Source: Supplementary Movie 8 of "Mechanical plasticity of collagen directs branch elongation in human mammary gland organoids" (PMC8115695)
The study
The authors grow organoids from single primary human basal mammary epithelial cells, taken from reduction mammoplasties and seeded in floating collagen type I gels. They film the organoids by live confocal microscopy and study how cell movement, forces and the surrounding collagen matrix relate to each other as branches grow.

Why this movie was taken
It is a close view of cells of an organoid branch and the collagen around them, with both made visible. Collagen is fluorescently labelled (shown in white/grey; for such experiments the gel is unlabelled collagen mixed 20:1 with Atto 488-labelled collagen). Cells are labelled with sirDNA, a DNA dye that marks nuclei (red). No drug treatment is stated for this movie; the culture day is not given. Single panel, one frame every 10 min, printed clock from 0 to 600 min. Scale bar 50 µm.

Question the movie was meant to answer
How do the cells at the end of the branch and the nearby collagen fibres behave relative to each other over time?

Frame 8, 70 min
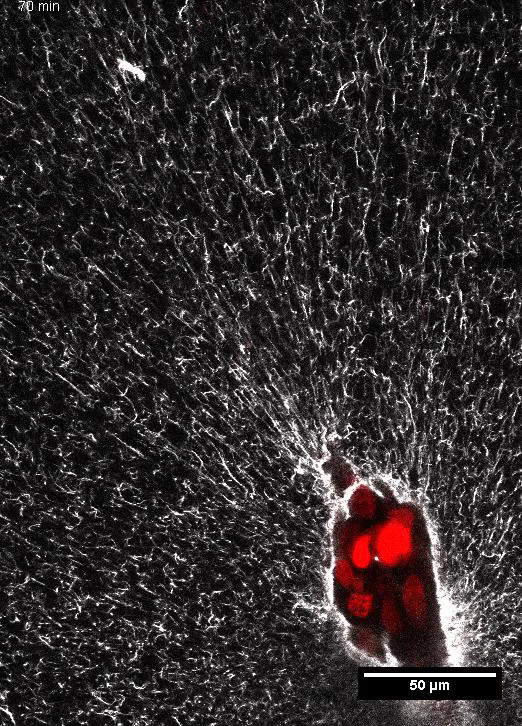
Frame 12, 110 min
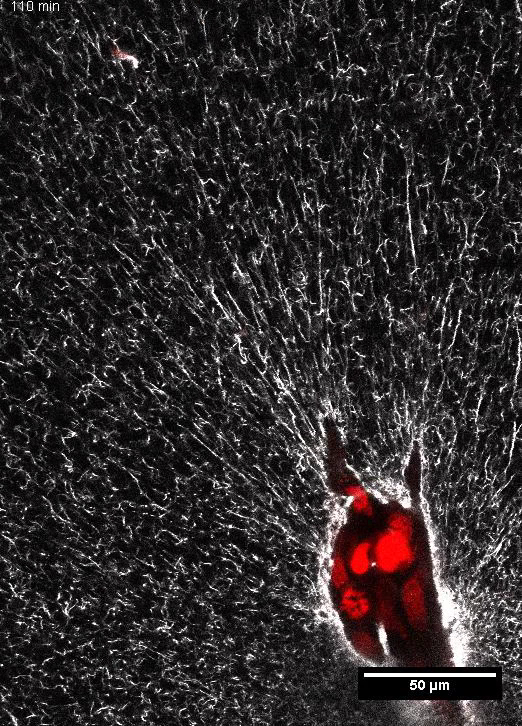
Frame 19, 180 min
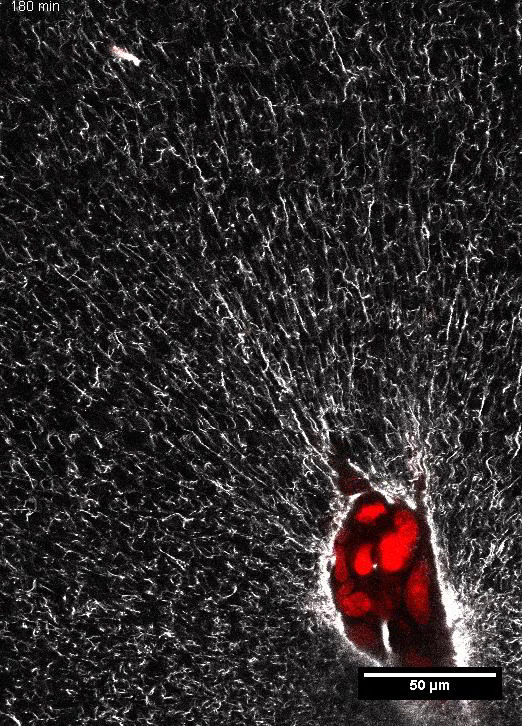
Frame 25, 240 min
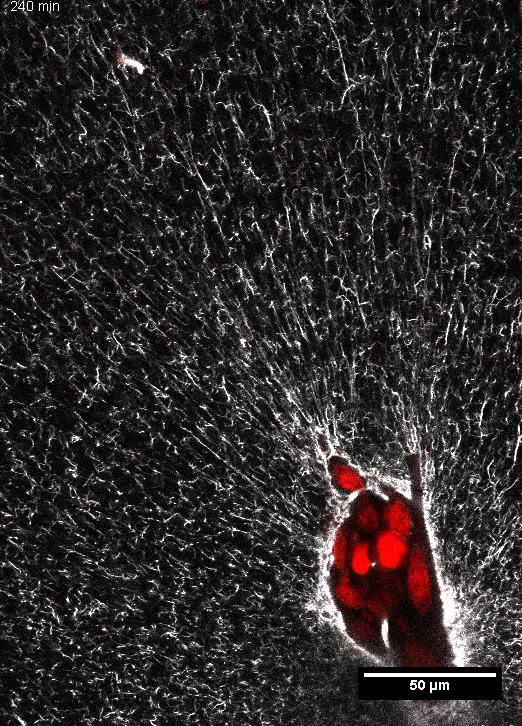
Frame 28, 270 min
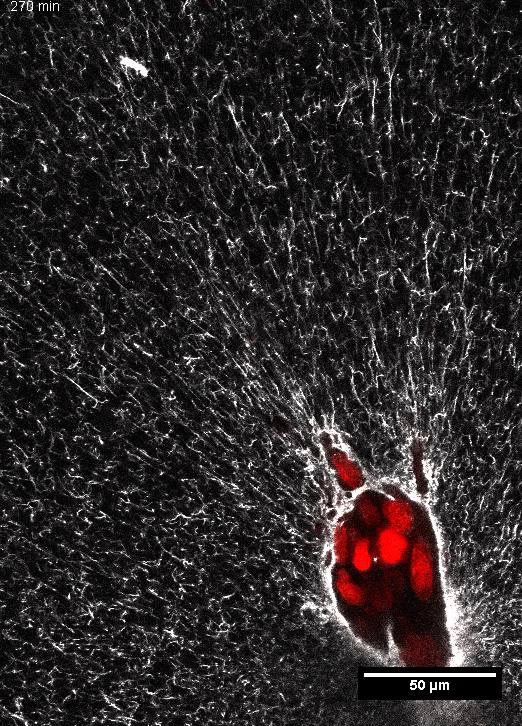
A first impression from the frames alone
A nucleus withdraws behind the collagen gap, divides there, and a daughter nucleus is placed beyond the gap. A nucleus sits at the base of the protrusion and in the gap at 100-110 min. A nucleus then lies inside the branch front by 130 min, forms a plate across the branch axis at 170-180 min, and by 200 min one chromatin mass lies beyond the cap inside the protrusion. The protrusion shortens but persists throughout. Interphase nuclei usually pass matrix pores slowly because the nucleus is stiff. Here anaphase may have carried condensed chromatin through the constriction within about 10-20 min, with a retained process guiding both the spindle and the daughter's place. Division could thus be a way to get a nucleus through confining collagen and hand over the lead position, a use of mitosis that the background does not mention.

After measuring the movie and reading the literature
Dividing branch cell delivers one daughter through matrix gap
In one division at the end of a human breast organoid branch, DNA lying in a protrusion beyond an opening in the collagen moved back into the branch, the cell divided there, and within ten minutes one set of chromosomes lay beyond the opening again, in the protrusion that had stayed in place.

This rests on one division, in one organoid and one optical plane. There is no membrane label, no 3D stack and no perturbation, so cell ownership, true opening size and cause cannot be tested here.

At the front of the branch a dense collagen cap separates the wide epithelium from a narrow pocket at its left corner. The first reader saw a nucleus leave that pocket, divide behind the cap, and return one daughter. The pixels support the sequence. DNA lies in the pocket at frames 10-11, through the opening at frame 12, and inside by frame 14. Chromatin clumps, then forms a plate about 11 by 5 µm. At frame 20, two masses stand 15 µm apart, perpendicular to the plate, the outer one beyond the collagen. Their DNA signal sums to the plate's (95,040 and 90,349). Focus does shift between frames 19 and 20, but frame 18 matches frames 20 and 21 in focus (0.84, 0.90), so this is a true anaphase. Of two divisions resolved in the movie, one involves a gap.

The withdrawal is somewhat less secure. Focus changes between frames 9 and 12, and a second nucleus-like profile lies just inside the front until frame 11. The in-plane opening, 1.5 to 4.5 µm when open, varies with threshold and focus.

The interpretation is only partly supported. That the dividing cell owns at least part of the pocket is likely, because its chromosomes were delivered there. That mitosis is a means to pass confining collagen is not supported. DNA was already beyond the opening before division. Fig. S4d appears to show this same branch in another plane, with a nucleus lying in the neck at 0 and 70 min and an empty pocket at 170 min. If so, the opening already admitted an interphase nucleus, which is what the reader said would refute the idea, while the return of the nucleus to the branch before division gains support. Fig. 4f shows nuclei squeezing through such pores without division. The outer daughter stays in the pocket without visible branch advance, so handing over the lead is untested.

Known rules explain much: long axis sets division axis in collagen, and retained processes orient division in fibrin; neural crest leaders leave a distal daughter in front. The source material examined does not describe the division. Movie 11, the only other movie able to show it, shows no repeat and seems to be the same organoid.

What is left is a clear single case of sisters placed on opposite sides of a matrix opening. Membrane-labelled, fast 3D films of many tip divisions would show whether it is more than ordinary oriented division.

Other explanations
1. Refocusing onto another nucleus at f20: about 2%. For: f19-20 correlation 0.60. Against: f18 and f20-21 match in focus (0.84, 0.90), plate lost, sum conserved.
2. Two nuclei at f8-12, only one of which divides: about 20%. For: two profiles, focus shifts. Against: they join at f11; DNA sum 76k, 70k, 70k over f11-13; Fig. S4d shows a nucleus in the neck and later an empty pocket, if the same recording. The outer placement stands either way; the withdrawal would not.
3. Opening wide enough in 3D for free passage, so no squeeze: about 60%. For: nucleus in the neck in Fig. S4d, in-plane width varies with focus. Against: collagen pinches both sides at f12 and f20-22.
4. Ordinary long-axis spindle rule plus anaphase elongation, no special role for the gap: about 80% sufficient; compatible with the best explanation.
5. Pocket belongs wholly to a neighbour: about 10%; the outer set inside it argues against.

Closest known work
Nearest: PMC4872764 (opened, passages): in 3D collagen the cell's long axis predicts its division axis; it cites 3T3 cells in fibrin that round the body, keep long protrusions and divide along them. Same: spindle axis and retained process. Left as new: sisters end on opposite sides of a collagen opening at an epithelial branch front, n = 1.
PMC9214262 (opened, passages): neural crest leaders divide into a distal daughter that keeps the lead and a proximal follower. Same: axial division at the front. Differs: no matrix gap; lead inheritance untested here.
PMC7619237 (opened, passages): elongated endothelial tip cells keep processes through mitosis. Differs: they avoid rounding; no collagen constriction in the passages read.
PMC7887597 (opened, passages): mitotic cancer cells push collagen apart along the division axis.
PMC10903482 (opened, passages): same organoids, small cage pores, no mitosis in the passages read.
PMC6115875 (abstract only): fungal nuclei cross constricted pegs during mitosis.
PMC8115695 (source): Fig. 4f, S4e nuclear squeezing.

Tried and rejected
Focus drift: real, but excluded as the cause of the plate-to-pair change by focus-matched frames. Unrelated outer nucleus: rejected by DNA sum and geometry. Gap opening at f11 and closing at f27 as a biological event: not claimed, since both accompany focus shifts and depend on threshold. Pocket area as a measure of process retention: failed, region leaked into the gel in most frames. Daughter brightness difference: not interpreted, one plane. Mitosis as a means of passage: not kept, because the opening seems to hold a nucleus earlier (Fig. S4d) and DNA was already beyond it. Repeats: none found. Search for the 3T3-in-fibrin paper did not return it.

